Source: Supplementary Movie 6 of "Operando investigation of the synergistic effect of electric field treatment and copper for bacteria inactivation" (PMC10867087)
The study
The authors fix Staphylococcus epidermidis bacteria to a lab-on-a-chip device with gold electrodes, expose them to electric field treatment (EFT), copper ions or both, and follow membrane damage under the microscope.

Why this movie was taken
It belongs to the single-cell comparison of copper only, EFT only and EFT plus copper, and is the EFT plus copper case (2 mg/L copper, 2 µs pulses). The recording was made after the pulses had been removed, so no field is on. Single panel: grey is differential interference contrast (DIC), showing the immobilised bacteria; red is propidium iodide (PI), present in the solution, which enters bacteria with a compromised membrane and fluoresces when bound to DNA. The yellow circle was added by the authors to mark the area to follow. The printed clocks give the time of each PI image (PI_2) and each DIC image, taken about 1.8 s later; PI time runs from 0 to about 60 s, and zero is not the time of the pulses. Scale bar 2 µm.

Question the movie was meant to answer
After the pulses, with copper present, does the PI signal of individual bacteria change, and if so, when and how fast?

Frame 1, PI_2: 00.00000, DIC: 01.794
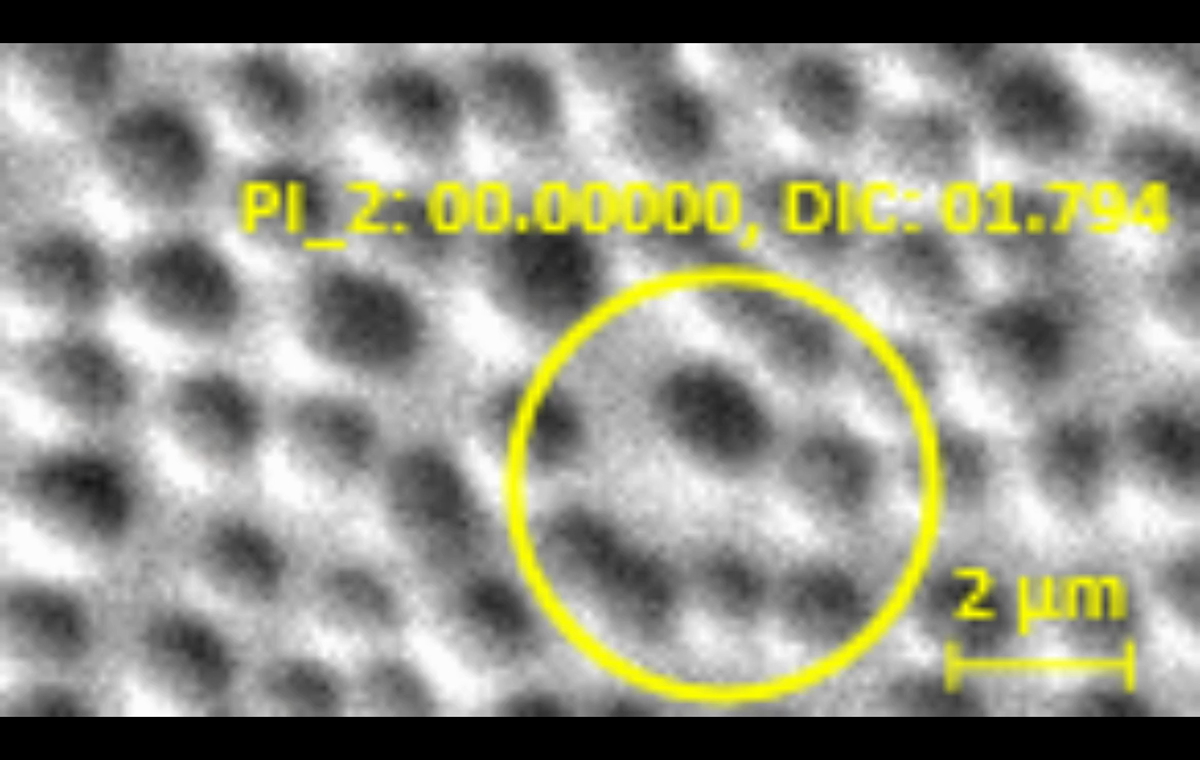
These are Staphylococcus epidermidis cocci fixed to the chip, each about 1 µm across; a few are paired or elongated, probably cells that were dividing. Each coccus has a single plasma membrane beneath a thick, porous peptidoglycan wall. The wall lets small molecules through, so the membrane is the real barrier: it holds the ion gradients and membrane potential, and when intact it largely keeps out propidium iodide (PI), a charged dye that brightens on binding DNA.

From other work, an electric pulse charges the membrane and can open pores, which may reseal once the field is off or persist and grow. Copper ions can bind thiols, disrupt iron-sulfur proteins and promote oxidative damage, so copper could plausibly hinder resealing or enter through the pores. With the pulses already over, a new PI signal would mean that the barrier failed, or leaked enough dye to detect, after the field was gone.

At time zero no coccus shows detectable PI, including those in the marked area, and DIC shows discrete, intact-looking cell bodies with no obvious lysis. Any pores remaining from the pulses have therefore not yet admitted enough dye to be seen. That does not prove the membranes are undamaged: small or resealed pores, and copper injury inside the cell, would be invisible here.

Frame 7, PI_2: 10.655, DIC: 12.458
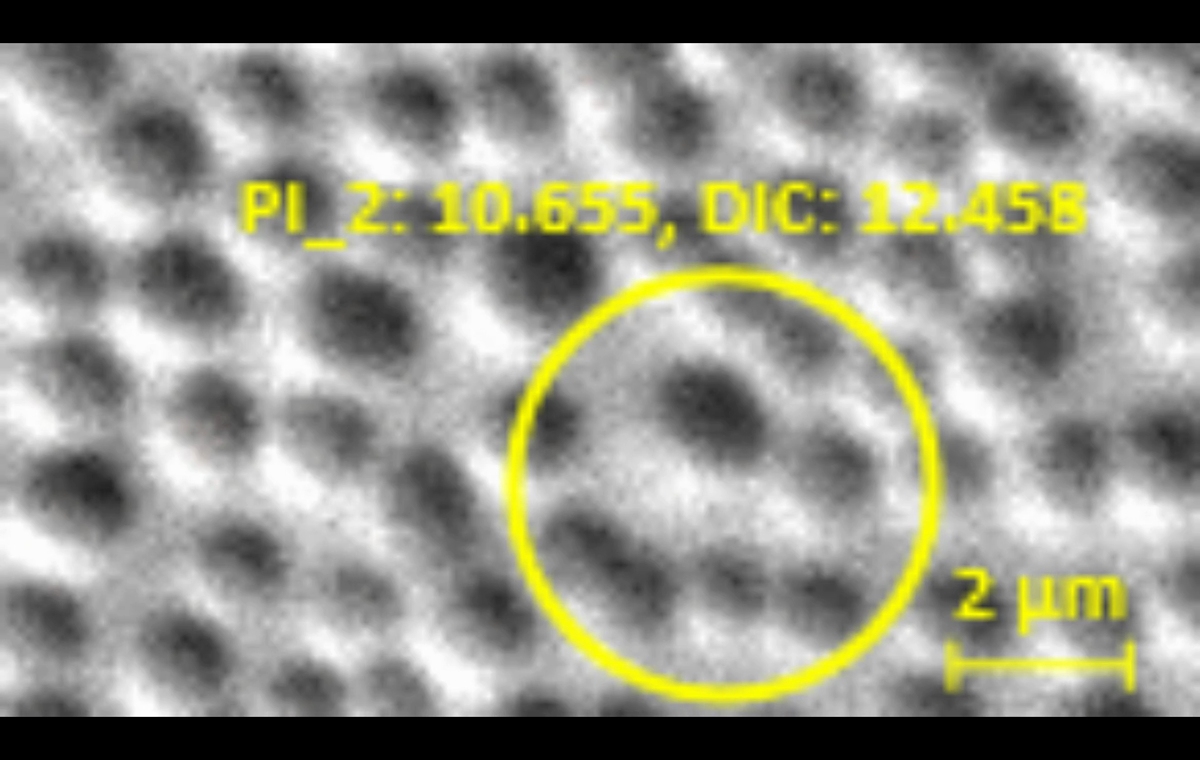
The cocci still exclude PI almost 11 s into the recording, apart from the faintest trace on one coccus to the left of the marked area, at the limit of detection. Each keeps its place, outline and DIC contrast, so there is no sign of lysis or gross loss of cell contents.

This quiet stretch argues against large pores left open by the pulses: dye already in the medium should cross a micrometre-sized cell in well under a second, so a wide, lasting breach would probably have lit its DNA by now. What remains possible is that the membranes were never opened enough or have resealed, or that they hold small defects passing ions, perhaps copper, but too little PI to see. If copper is aggravating such defects, that injury is still silent here; unchanged DIC shows only that cell shape is preserved, not that the cells are healthy.

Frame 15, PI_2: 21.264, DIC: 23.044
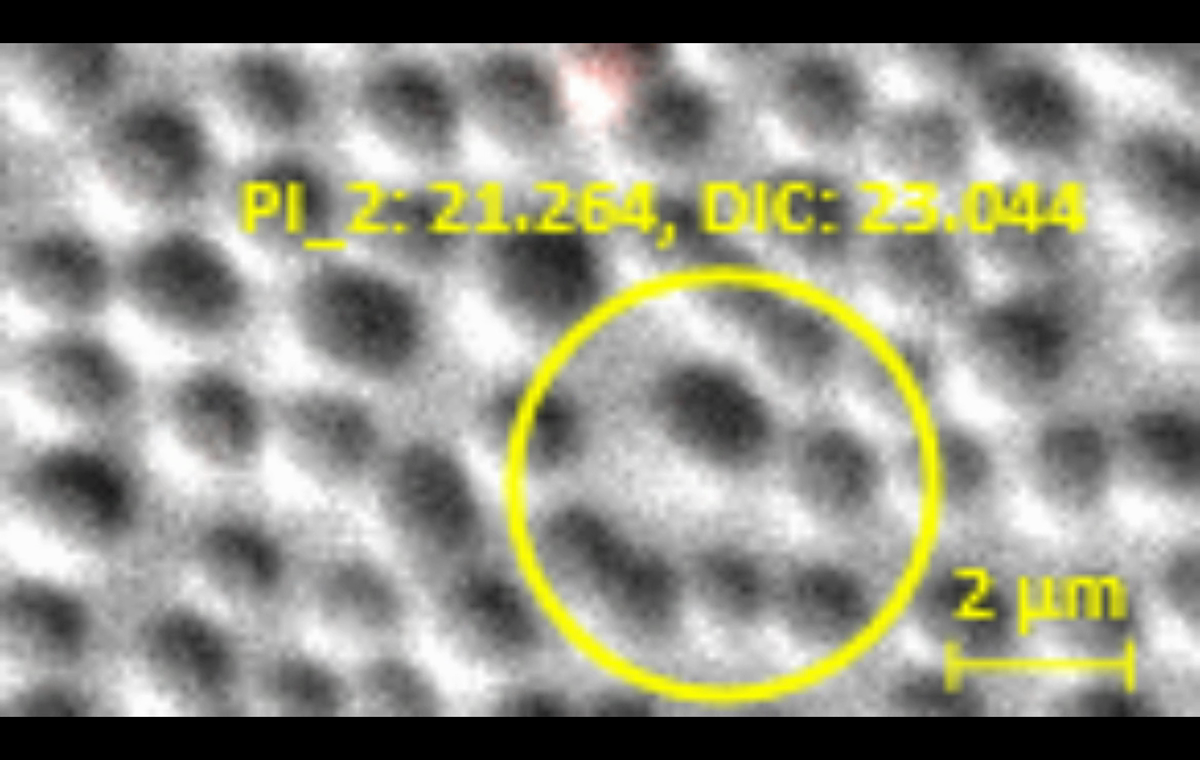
A coccus at the upper edge of the field, outside the marked area, is losing its membrane barrier with the pulses already over: PI is at most a trace at about 14 to 18 s and distinct by 21.3 s. Its neighbours, and every cell in the marked area, show no comparable uptake, so failure is cell by cell rather than synchronous. The faint trace on the coccus to the left of the marked area has not grown.

The same cell changes in DIC. By 23.0 s its bright flank is brighter and its opposite flank darker than before, while cells around it stay as they were. The two flanks are opposite sides of one body, so PI on the bright flank lies on the cell, although debris cannot be fully excluded where the frame edge cuts it off. Steeper contrast means that the cell's optical density has shifted, probably because solutes and water move once the membrane leaks.

A delay followed by sudden leakage fits a small defect that persisted and then widened, perhaps because copper injury prevented repair, but this movie alone cannot assign copper that role. No cell visibly lyses; a leaky membrane can sit inside an intact wall.

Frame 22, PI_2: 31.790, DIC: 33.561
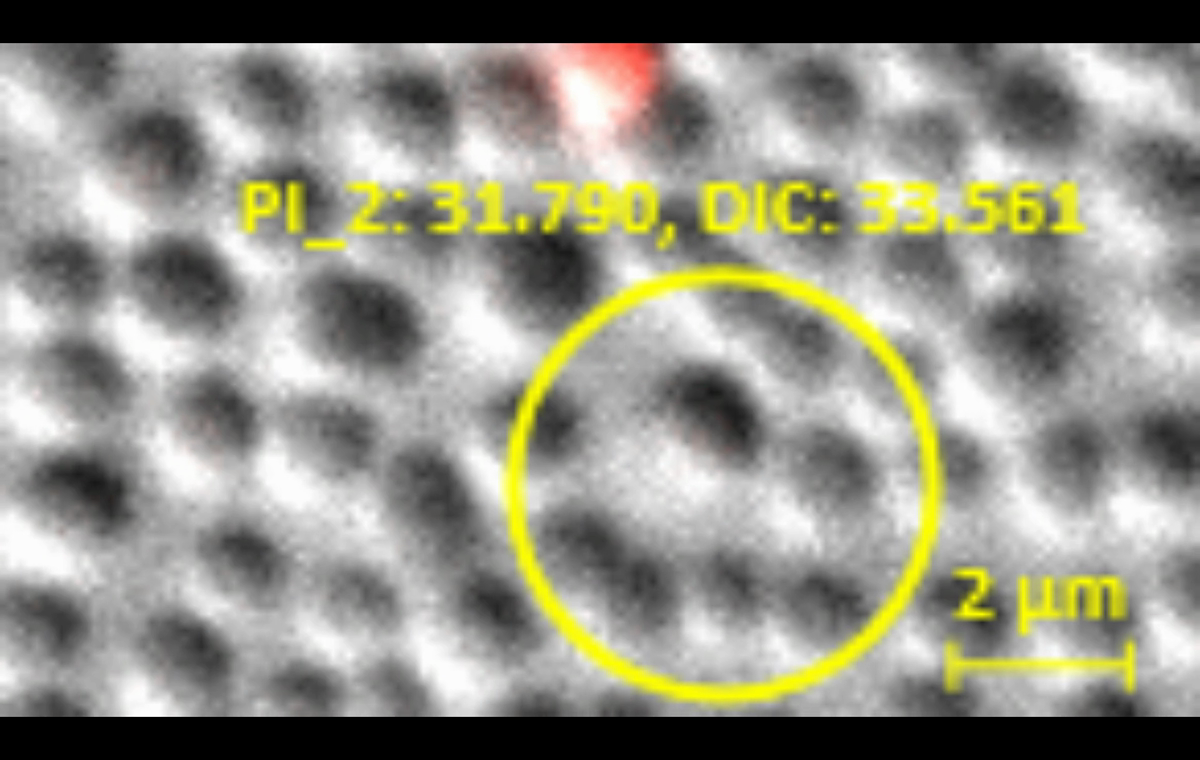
The leaking coccus at the upper edge fills with PI, so its membrane has stayed open rather than resealing. About two-thirds of its signal arrives between 21.3 and 24.8 s, and by 28.3 s it is level, roughly 10 s after the first trace. Filling over seconds, slower than free diffusion across a micrometre, suggests that a restricted leak or dye binding sets the pace. The levelling also holds where the display is not saturated, so it is real and probably means that the DNA sites are filling. The haze on its neighbour rises in step with it and without any DIC change there, so it is probably glow.

Two further cocci begin to leak. Toward the upper left, one flank of a coccus carries a faint trace of PI from about 25 s. Inside the marked area, the large coccus shows its first trace at 31.8 s, and by 33.6 s its DIC body has changed abruptly: the dark part is about 15% smaller, its far edge has drawn inward and its near flank is brighter, while comparable neighbours are unchanged. This probably reflects contraction or redistribution of the cell contents as ions and water leave, beginning before much PI can enter. Other cells in the marked area still exclude detectable PI.

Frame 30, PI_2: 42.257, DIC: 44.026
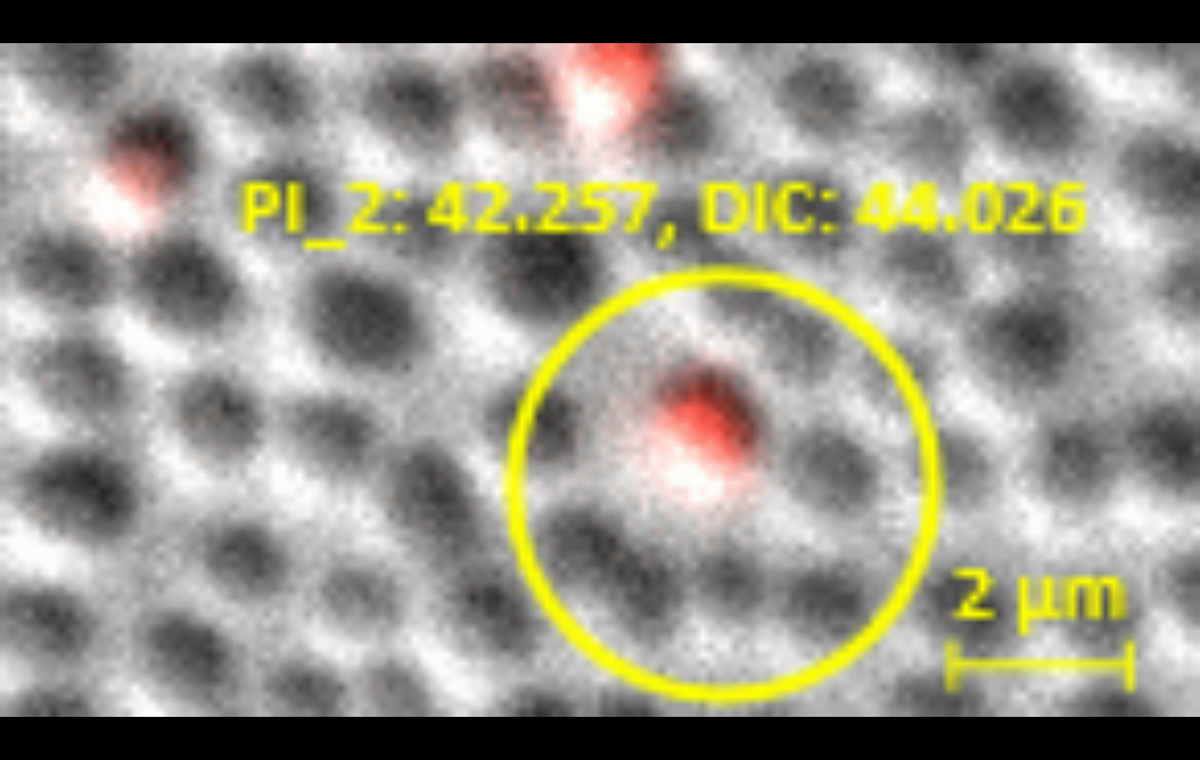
The large coccus in the marked area has now clearly lost its membrane barrier, and it is still filling. PI is obvious by 35.3 s, more than doubles by 38.8 s and gains about half as much again by 42.3 s, so it enters over more than 10 s, again well after the pulses. The upper-left coccus follows: its old trace strengthens at 35.3 s, roughly quadruples by 38.8 s and doubles again by 42.3 s, with no sign yet of a plateau.

This third cell repeats the DIC change as its uptake accelerates: by 37.1 s its core darkens and its dark outline draws inward. All three leaking cells therefore change optically near the start of strong dye entry, as expected if small solutes and water move first and the contents contract, although DIC cannot identify what has left. The marked cell's dark body stays narrower. DIC contrast softens across the whole field at 44 s, but similar unstained neighbours keep nearly their former area.

The staggered onsets suggest that each cell reaches its own breaking point, probably through differing pulse damage or copper injury, although copper's role needs the comparison movies. Most neighbours still exclude PI, and all three stained cells remain in place without visible bursting, consistent with walls that still hold.

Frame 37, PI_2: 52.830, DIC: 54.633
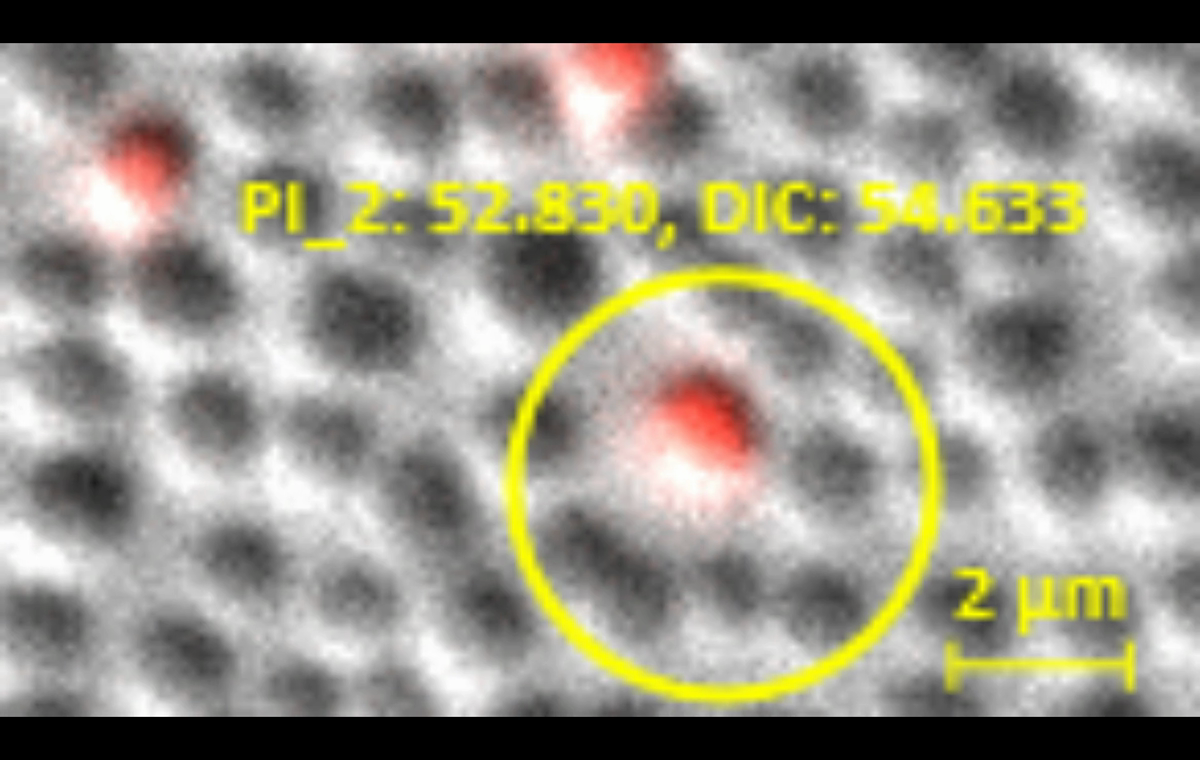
The upper-left coccus is still leaking: its PI climbs almost steadily from 42.3 to 52.8 s, to about two and a half times its starting level, and becomes visible over more of its dark DIC side. Partial resealing is therefore unlikely. Its uptake has run for nearly 30 s since the first trace, whereas the upper-edge cell filled in about 10 s, so its membrane probably has a smaller or more slowly widening defect. Slower access of dye to its DNA could contribute.

The marked coccus gains roughly another 40%, mostly by 45.7 s, and then slows, as expected if its DNA sites are approaching saturation. The upper-edge cell barely changes. Neither loses its stain, so stained DNA is being retained. Faint PI around the filled cells grows with their brightness and is probably glow; no further coccus clearly gains its own signal. All three stained bodies stay in place without visible bursting. Failure therefore remains confined to individual cells that differ in both onset and leak rate.

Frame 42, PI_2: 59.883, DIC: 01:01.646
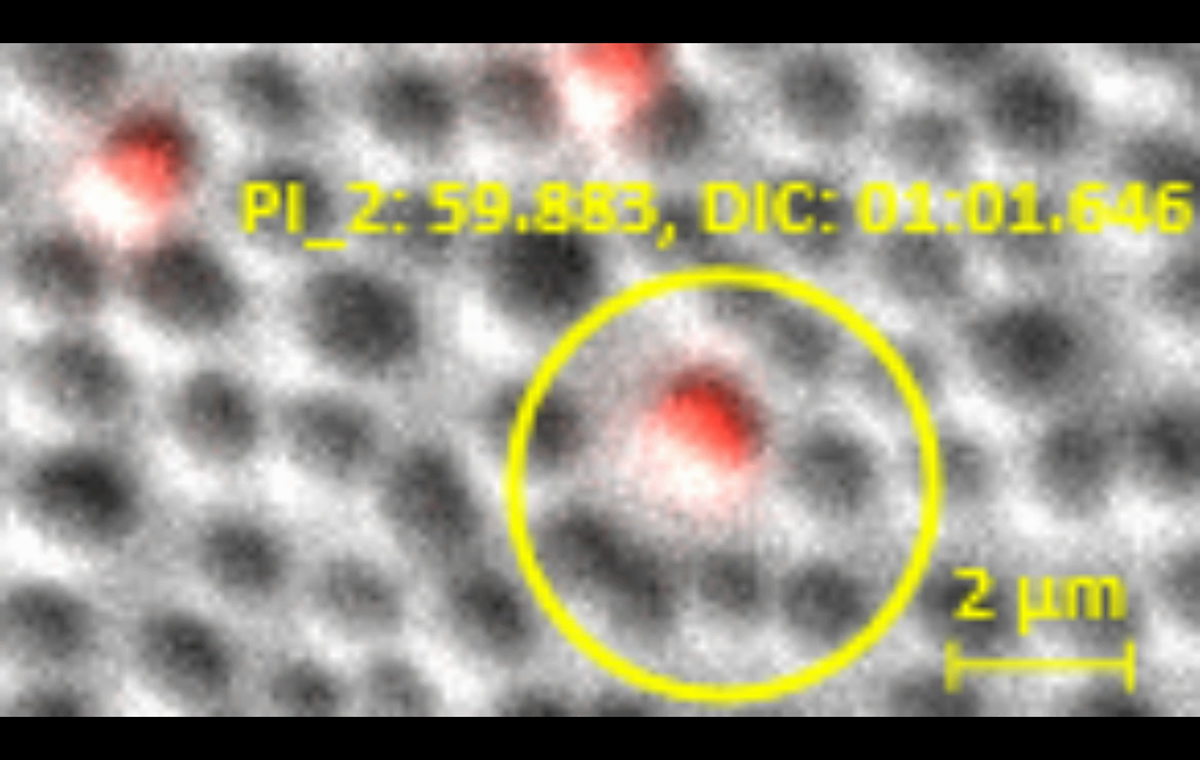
The three leaking cocci still show no sign of regaining a membrane barrier, and no further cell clearly joins them. The upper-left coccus gains about another 30% by 59.9 s and has not reached a plateau, after about 35 s of uptake, which supports a restricted leak. The marked coccus is now nearly level and the upper-edge cell stays level. Retained signal shows that stained DNA stays inside, but near saturation it cannot show whether their membranes are still open, since bound dye would remain even after resealing.

Over the minute, only three of several dozen cocci clearly fail, with first traces at roughly 14 to 18, 25 and 32 s. For these cells, the early quiet was therefore not lasting recovery. Hidden defects that worsen, probably aided by copper, fit this delay. The paper's companion movies lend some support: with copper alone a single coccus also lights up late and fills over roughly 25 s, whereas with EFT alone many cocci fill within about 3 s. Slow, isolated failure thus does not require pulses, though each movie is a selected field. The unstained cells keep their outlines; they exclude detectable PI, yet may carry smaller leaks or copper injury, so their survival is unknown.

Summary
The thin plasma membrane of each *S. epidermidis* coccus, beneath a porous wall, holds its ion gradients and normally keeps PI from DNA. Here the pulses were over, but copper remained. For about the first 11 s no coccus took up more than the faintest trace of PI, so none appeared to carry a large, lasting breach. Membranes then failed one cell at a time. A coccus at the upper edge showed a trace at 14 to 18 s, distinct PI at 21.3 s, and a plateau by about 28 s. A second, toward the upper left, carried a faint trace from about 25 s, filled visibly from 35 s and was still gaining at 59.9 s. The large marked coccus showed a trace at 31.8 s, gained most of its signal by 45.7 s and was nearly level by 52.8 s. Near the start of strong uptake each cell also changed in DIC; in the marked and upper-left cells the dark body drew inward, probably as solutes and water moved and the contents contracted. None lost its stain or visibly burst, consistent with walls that held. Most cells stayed unstained. Small surviving defects that worsened, probably because copper hindered repair, would explain the delay, but that mechanism is inferred.

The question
Yes: individual cocci turn from PI-excluding to PI-positive after the pulses, each at its own time. The marked coccus is unstained through 28.3 s, carries a trace at 31.8 s and is obvious at 35.3 s; it reaches about half its final signal near 39 to 40 s and over 80% by 45.7 s, a rise of about 14 s. The upper-edge cell takes roughly 10 s, two-thirds of it between 21.3 and 24.8 s, and the upper-left cell at least 35 s from its first trace. Images come about 3.5 s apart, limiting these timings. In the companion movies, copper alone also produces one late, slowly filling coccus, while EFT alone fills many cocci within about 3 s. Slow delayed failure therefore resembles the copper case more than direct electroporation, in line with the group's later account that EFT raises membrane permeability and so copper uptake (PMC12624728). This movie alone cannot assign the delay to copper, since it does not report copper entry, nor show later failures. Its own time since the pulses is not given; the related wide-field movie is described as a few minutes after them.

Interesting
The DIC change comes early: in the marked cell the dark body shrinks by about 15% by 33.6 s, when PI was last seen only as a trace, and stays small. Loss of ions and turgor before much dye enters is a plausible reading. I am confident that the change is real and confined to the leaking cells, less of its cause. A membrane-potential dye with faster DIC would test the order of events.

Uptake speed differs between cells, from about 10 s at the upper edge to more than 35 s toward the upper left. Defect size or growth may vary. I am confident of the difference, less of its cause, because DNA content and access also matter. Dyes of different sizes, corrected for DNA content, would help.

The marked and upper-left cocci are among the larger bodies. Pulse-induced membrane voltage rises with cell radius, and larger cells are generally easier to permeabilise (PMC6934533). Confidence is low: there are only two such cells, the upper-edge cell is cut off, and similarly large neighbours stay unstained. Cells beside stained cocci gain little beyond glow, so failure does not visibly spread within the minute. Measuring size against onset in hundreds of cells, followed by regrowth, could show who fails and whether unstained neighbours recover.

